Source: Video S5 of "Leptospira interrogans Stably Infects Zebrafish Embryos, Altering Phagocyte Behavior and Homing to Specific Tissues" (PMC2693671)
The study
The authors inject roughly 10 to 100 Leptospira interrogans serovar Copenhageni, a spirochete bacterium, into wild-type AB zebrafish embryos about 30 hours after fertilization, by the caudal vein or the hindbrain ventricle, and watch bacteria and host cells in the living, transparent embryo by microscopy.

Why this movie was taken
It goes with the observations at 24 hours after infection, here in the trunk in the region of the dorsal aorta. The related still figure is from the intravenous experiments with bacteria stained with SYTO 83 (red fluorescence), but this movie is a single greyscale DIC panel with no fluorescence channel, so bacteria are not marked by colour. Black arrows in the first frame point to cells; they are absent from the last frame, and the paper does not explain them. There are 40 frames; no clock is printed and the frame interval is not given. Scale bar 20 µm.

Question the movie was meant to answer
What do the cells in this part of the trunk look like one day after infection, and what, if anything, do they and their contents do over time?

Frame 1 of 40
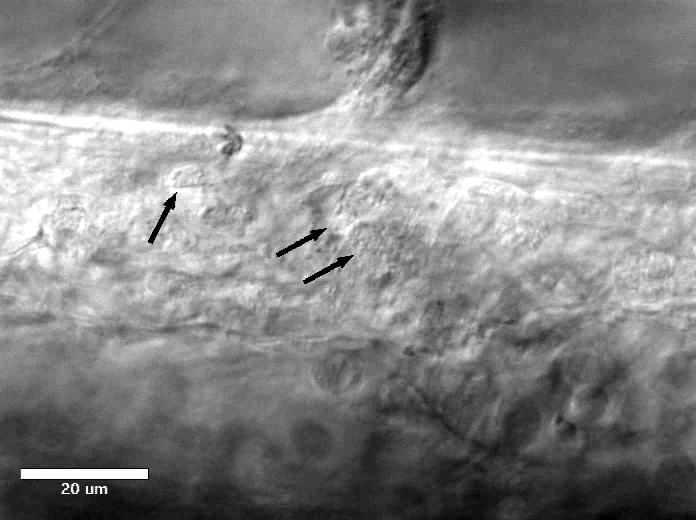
The trunk of this embryo, about 54 hours old, is facing the aftermath of a bloodstream spirochete infection. Large, smooth vacuolated cells, probably notochord, meet at a granular junction above the bright boundary that is likely the notochord sheath. Beneath it, the strip containing the arrowed cells is the dorsal aorta region, where endothelium, circulating blood and scattered mesenchyme lie close together; the rounded cells further ventrally may be blood cells in or near the vein.

In zebrafish of this age, adaptive immunity has not developed, so macrophages and neutrophils must take up injected bacteria. The ventral aortic wall is also producing blood stem cells, so phagocytes and blood precursors can share this tissue. The movie asks whether cells here carry bacteria, and whether they or their contents move.

At the start, one arrow marks a small cell, roughly 6 µm across, with a crisp outline just below the sheath; the other two point to a cluster of larger, coarsely granular cells. Such granularity would suit phagocytes packed with vesicles or ingested material, but granulocytes or stressed cells could look similar. No spirochete can be identified: leptospires are only about 0.1–0.2 µm thick, and DIC does not label them. Motion cannot be judged yet.

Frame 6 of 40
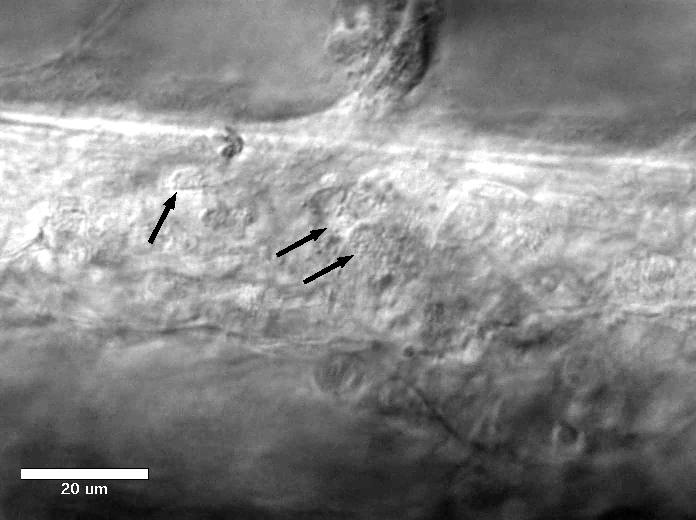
Blood still seems to be moving through the vessel beneath the arrowed tissue, so circulation has probably not stopped here one day after infection. In the lumen, rounded bodies about 7 µm across, a plausible size for erythrocytes, appear, shift or vanish between successive frames, while the overlying tissue stays in register. Single cells cannot be traced, so flow direction is unknown. About 30 µm of tissue without visible flow separates this lumen from the notochord sheath. The aorta usually runs close beneath the notochord, so the vein is the likelier reading, though the focal plane could pass beside the aorta.

Some cells resist the stream. A small refractile body, a rounded cell of about 5 µm next to it and a round outline of about 8 µm closer to the wall form a fixed group, and another rounded cell stays just under the wall. They could be attached to endothelium or lie outside the flow.

The arrowed cells hold their positions and the cluster's granules keep their arrangement. Between the cluster and the vessel wall, however, in a patch about 5 µm across, fine granules rearrange from frame to frame amid still tissue, probably vesicles jostling inside one cell. Neither migration nor bacterial uptake is visible.

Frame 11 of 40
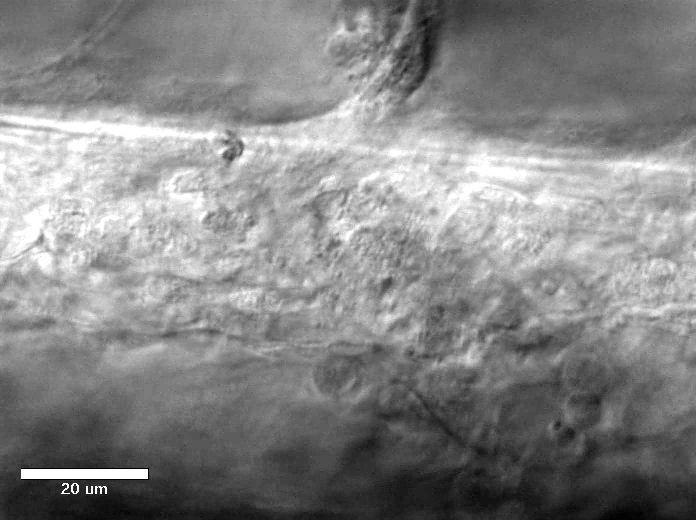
Blood cells pass through the vessel unevenly. Several rounded cells fill the lumen in frames 7 and 8, then most of its length clears again by frame 9. Pulsatile flow bringing cells in groups could do this, but without a frame interval it cannot be tied to the heartbeat.

Not every cell is swept along. The rounded cell under the wall stays put, and so does the held group present from the start: the refractile body, the rounded cell beside it and the larger round outline nearer the wall, which stand out most clearly when passing cells leave them uncovered in frames 9–11. The refractile body alternates between a plain ring in frames 6–8 and a ring with a small dark granule at its edge in frames 9–11. The group may be attached to endothelium or lie outside the flow; nothing here shows that infection causes it.

The cells that had been arrowed stay in place, with outlines and granules unchanged. The only lively contents in the tissue are those of the small patch between the cluster and the vessel wall, where submicrometre granules keep changing their arrangement. They show no net direction, so jostling within a soft or vacuolated cytoplasm is likelier than transport along a track.

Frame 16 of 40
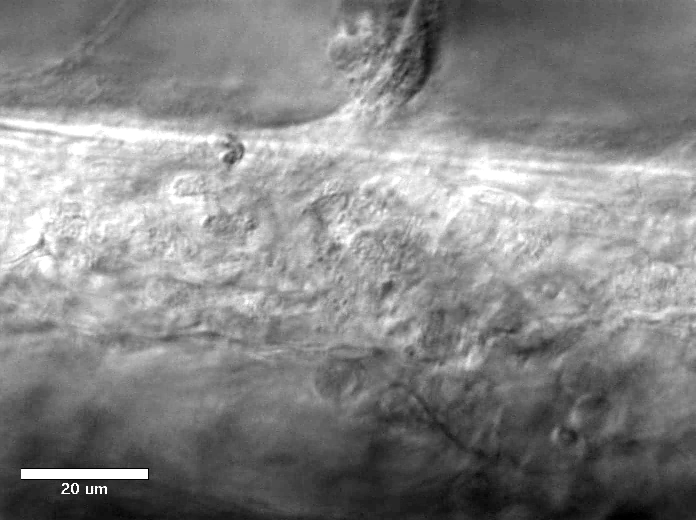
A small group of bodies remains held in or beside the vessel while other blood cells pass. The refractile body, the cell beside it and the larger round outline nearer the wall are all still there, so they are probably attached to endothelium or lie just outside the stream. Darker bodies appear near them in frames 12 and 15 and are gone by the next frame, as expected of cells carried in moving blood.

The refractile body has lost its small dark granule from view by frame 12 and stays a ring about 4 µm across through frame 16. The adjoining cell fades in frames 13 and 14 and regains an outline by frame 15. Because the tissue above stays sharp, these bodies are probably rocking or shifting slightly in depth as flow pushes them. The ring could be a vesicle, cell fragment or small blood cell; its appearance alone does not show engulfment.

The formerly arrowed cells remain settled and their granules keep their places. Ventral to them, the active patch now resolves into separate dark granules a little under 1 µm wide: two lie side by side in frames 13 and 14, and three form a new arrangement by frame 16. Such local mixing suits mobile vesicles inside a phagocyte, but a dying cell with freely moving granules could look the same.

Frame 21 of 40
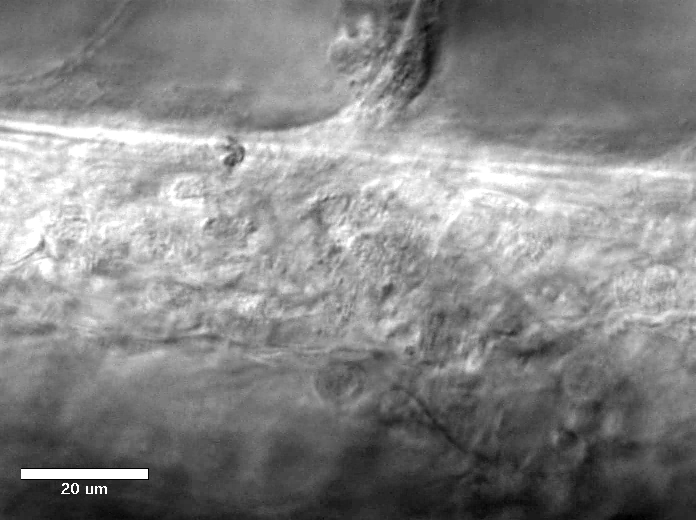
The tissue holds its position while blood probably keeps moving through the vessel below. Few sharply defined cells cross the lumen, but blurred dark patches in its deeper part change from frame to frame without a traceable path, as cells flowing outside the focal plane would.

The rounded cell under the wall, about 8 µm across, stays put and keeps the curved inner outline it has had all along. This could be a nucleus, since fish erythrocytes are nucleated, but a leukocyte, blood precursor or bulging endothelial cell would also fit. In the held group, the round outline nearer the wall, the adjoining cell and the refractile body all remain recognizable through frame 21, although the adjoining cell is darkened in frame 17 by a body that may be passing over it.

In the granular cluster, even a distinct dark granule keeps its place, so its contents look fixed. The small patch between the cluster and the vessel wall is at its liveliest here: its fine granules are reshuffled in almost every frame from 17 to 21. This contrast inside the same focal plane argues that the motion belongs to one cell rather than to the embryo or the microscope. No bacterium or engulfment is identifiable.

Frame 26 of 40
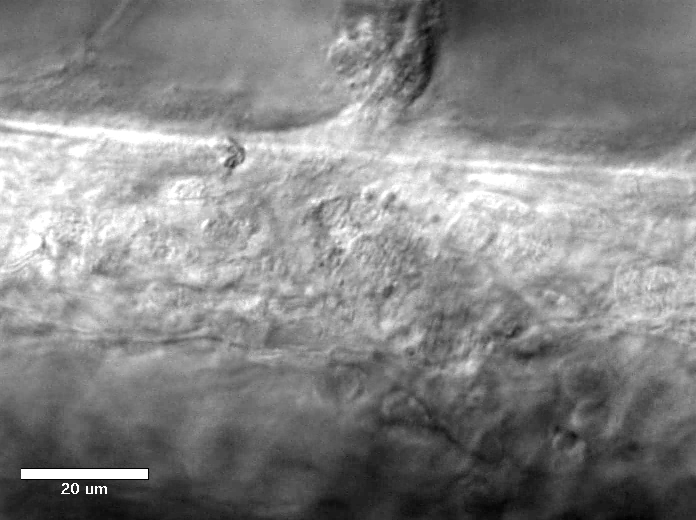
Two granules at the upper edge of the granular cluster draw together. Each is about 1.5 µm across and both have been in place since the start; their centres, about 2 µm apart before, are about 1.7 µm apart by frame 26, and a dark bridge now joins them. This could be vesicles docking before they fuse, or one sliding beneath the other. A focus shift between frames 22 and 25 makes all the edge granules darker, so their greater clarity is not itself new content, but neighbouring granules sharpen without moving closer. Their size and shape do not identify them as leptospires.

Blood flow probably continues, with more cells passing close to this depth: the lumen is quiet in frames 22 and 23, then from frame 24 dark rounded patches enter and rearrange between frames. The held group still resists the flow. Its refractile body keeps its place while its outline flickers, and the cells beside it fade around frames 24–25 and return at frame 26, which passing cells and the focus shift can explain.

The patch between the cluster and the vessel wall keeps rearranging its fine granules. The cluster itself stays put.

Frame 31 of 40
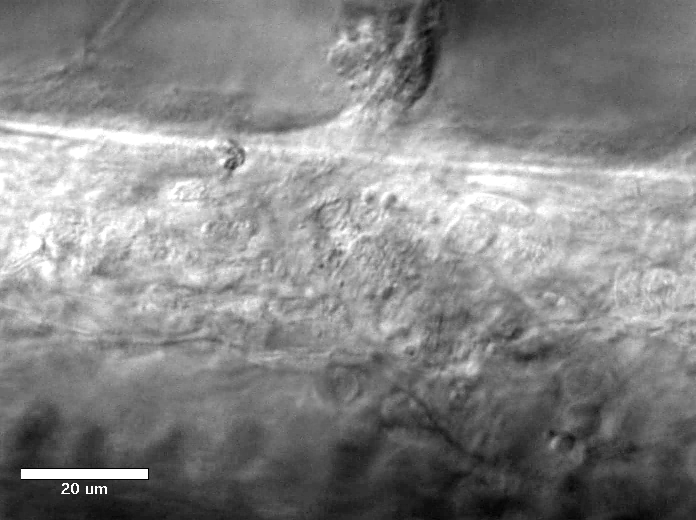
Blood cells still pass through the vessel in uneven groups, which argues that circulation persists throughout this stretch. By frame 31 several blurred, rounded patches, each roughly 6–7 µm wide, line up along the vessel, as a file of erythrocytes out of the focal plane would. None can be followed between frames, so direction and speed remain unknown.

The cell under the wall holds its place against this traffic, and its curved inner outline persists without settling its identity. The refractile body also stays put, again with a small dark granule beside its ring. The adjoining cell is recognizable from frame 28 to frame 31, darkened in frame 30; it is the same held neighbour rather than a newcomer.

At the cluster's edge, the paired granules close further, from about 1.6 to 1.3 µm between centres, and look like one elongated body by frame 31. Slow vesicle fusion would produce this, though overlap in depth cannot be excluded. The other edge granules stay as they were. Fine granules still rearrange in the patch between cluster and vessel wall, and a second granular patch just inside the vessel wall also changes its pattern in frames 26–31. That one may lie at a depth visible only in the present focus. No bacterial uptake is visible.

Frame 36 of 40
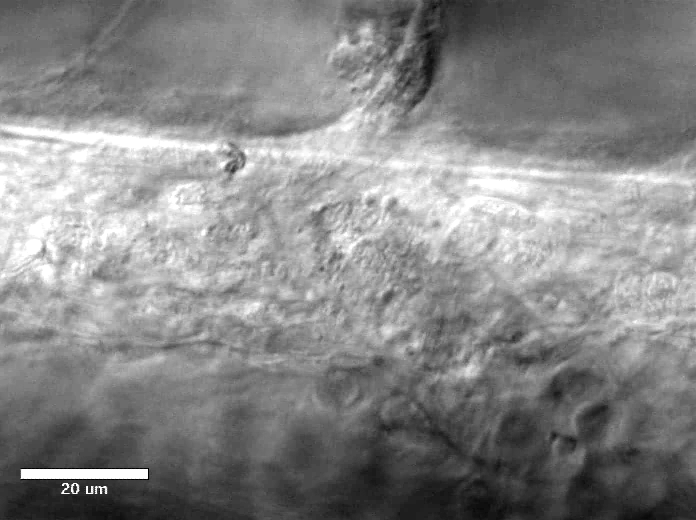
Passing blood cells crowd around the held group, suggesting that this part of the vessel is a slow-flow pocket or a place where cells stick briefly. At frame 32 its members are faint. Dark bodies lie over or beside its two rounded cells at frame 33, another joins on the side nearer the granular cluster at frame 34, and by frame 36 three bodies roughly 5–9 µm across have clear edges. Two occupy the positions of the long-held cells, so only the third, nearer the cluster, is clearly an addition. Erythrocytes are plausible, but leukocytes cannot be excluded, and clustering beside the refractile body is not engulfment of it.

Blurred patches elsewhere in the lumen still rearrange, so flow probably continues. The granular cluster stays settled. From frame 33 the paired granules at its edge can no longer be told apart and form one elongated body. It stays single after the focus returns most of the way at frame 32, so refocusing alone does not explain the change; fusion of two vesicles is plausible, with close overlap the main alternative. The fine granules ventral to the cluster still move, but more slowly, and one dark body among them keeps its form through frames 32–35. No bacterium is identifiable.

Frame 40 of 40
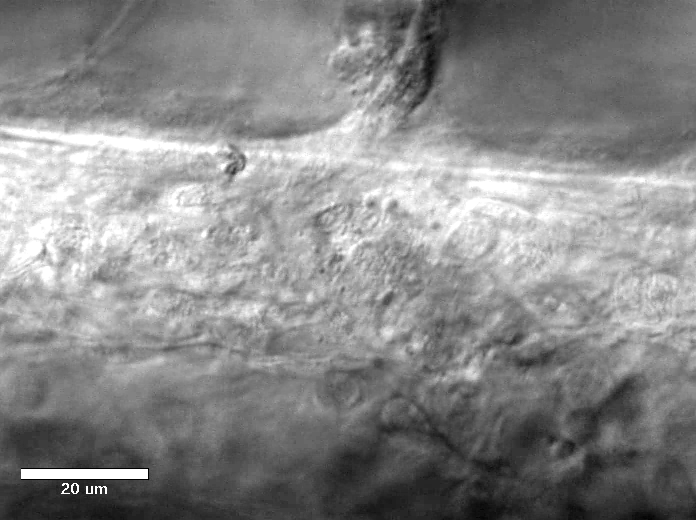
The crowding around the held group proves brief. By frame 37 the cell nearer the granular cluster is gone, while the long-held cells and the refractile body are visible again in their old places through frame 39. A new rounded cell about 6 µm across appears on the far side at frame 39; at frame 40 a dark, slanting shape roughly 10 µm long lies nearby, partly covering the group. That could be a flattened erythrocyte seen edge-on, or cells overlapping out of focus. This turnover fits passing blood meeting a few held bodies better than lasting aggregation.

The granular cluster ends where it began relative to the notochord sheath. The two edge granules that came together remain a single body to the last frame, so the change lasts, whether by fusion or by one lying over the other. The patch between the cluster and the vessel wall is still rearranging its fine granules. Over the whole movie, then, settled cells do not migrate, but their contents are not all still: one small region jostles continuously and one pair of granules appears to merge. Both suit phagocytes processing vesicles, yet without a bacterial label the movie cannot show whether any of them contain leptospires.

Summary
One day after infection, settled cells lie between the notochord and a vessel in which blood apparently still circulates. The frame interval is unknown, so times are frame numbers. Beneath the probable notochord sheath, the arrowed small cell and coarsely granular cluster stay in place from frame 1 to frame 40; a slow shift of about 3 µm carries all the tissue together and is not migration. Their contents are mostly fixed, with two exceptions. In a patch about 5 µm across between the cluster and the vessel wall, fine granules rearrange throughout, fastest around frames 14–22. At the cluster's upper edge, two granules about 2 µm apart draw together from about frame 21 and cannot be told apart from frame 33.

In the lumen, rounded bodies of erythrocyte size come and go unevenly: many in frames 7–8, few in frames 22–23, and a blurred row at frame 31. The lumen lies about 30 µm below the sheath, so it is more likely vein than aorta. A cell under the wall and a group of two rounded cells with a small refractile body hold their places throughout; the crowding in frames 33–36 is passing cells added to this group. Zebrafish this young rely mostly on macrophages and neutrophils against bacteria, and after bloodstream injection of *E. coli* many macrophages become loaded with them [PMC4073276].

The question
The movie answers partly. It shows a small, crisply outlined cell and larger granular cells settled beside a vessel, and no migration (frames 1, 11, 21, 31 and 40). It also shows that contents do move locally: granules jostle in one small region without net direction, and one pair of granules appears to merge (frames 21–33). A focus shift at frames 23–25, partly reversed at frame 32, darkens granules generally but does not explain either change, since neighbouring granules stay fixed. The largest activity is the turnover of blood cells below.

Whether the granular cells are phagocytes holding leptospires is not answered. Granularity and vesicle movement are compatible with this, but no spirochete is identifiable and no engulfment is seen. Without an uninfected embryo, none of this can be attributed to infection.

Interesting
1. The jostling granules lie ventral to the arrowed cells, in what is probably one cell. A phagocyte with mobile vesicles, a granulocyte or a dying cell could look alike. I am confident of the motion, unsure of the cell. Macrophage and neutrophil reporters, a death marker and fluorescent leptospires, with a known frame interval, would distinguish these.

2. The merging granules could be vesicles fusing, possibly phagosomes, or two bodies overlapping in depth. I am confident that they approach, moderately confident that they merge. Fast z-stacks with membrane and lysosome labels would test fusion; labelled bacteria would show what they hold.

3. Some bodies resist the flow: the cell under the wall and the held group. They could be adherent leukocytes, budding blood precursors or cells outside the lumen. I am confident of their persistence, unsure of their identity. Endothelial and leukocyte reporters in infected and mock-injected embryos would help. A rounded outline of about 6 µm at the end of a thin line near the wall is traceable from the first frame, so it is a standing structure rather than a cell rounding up during the movie.

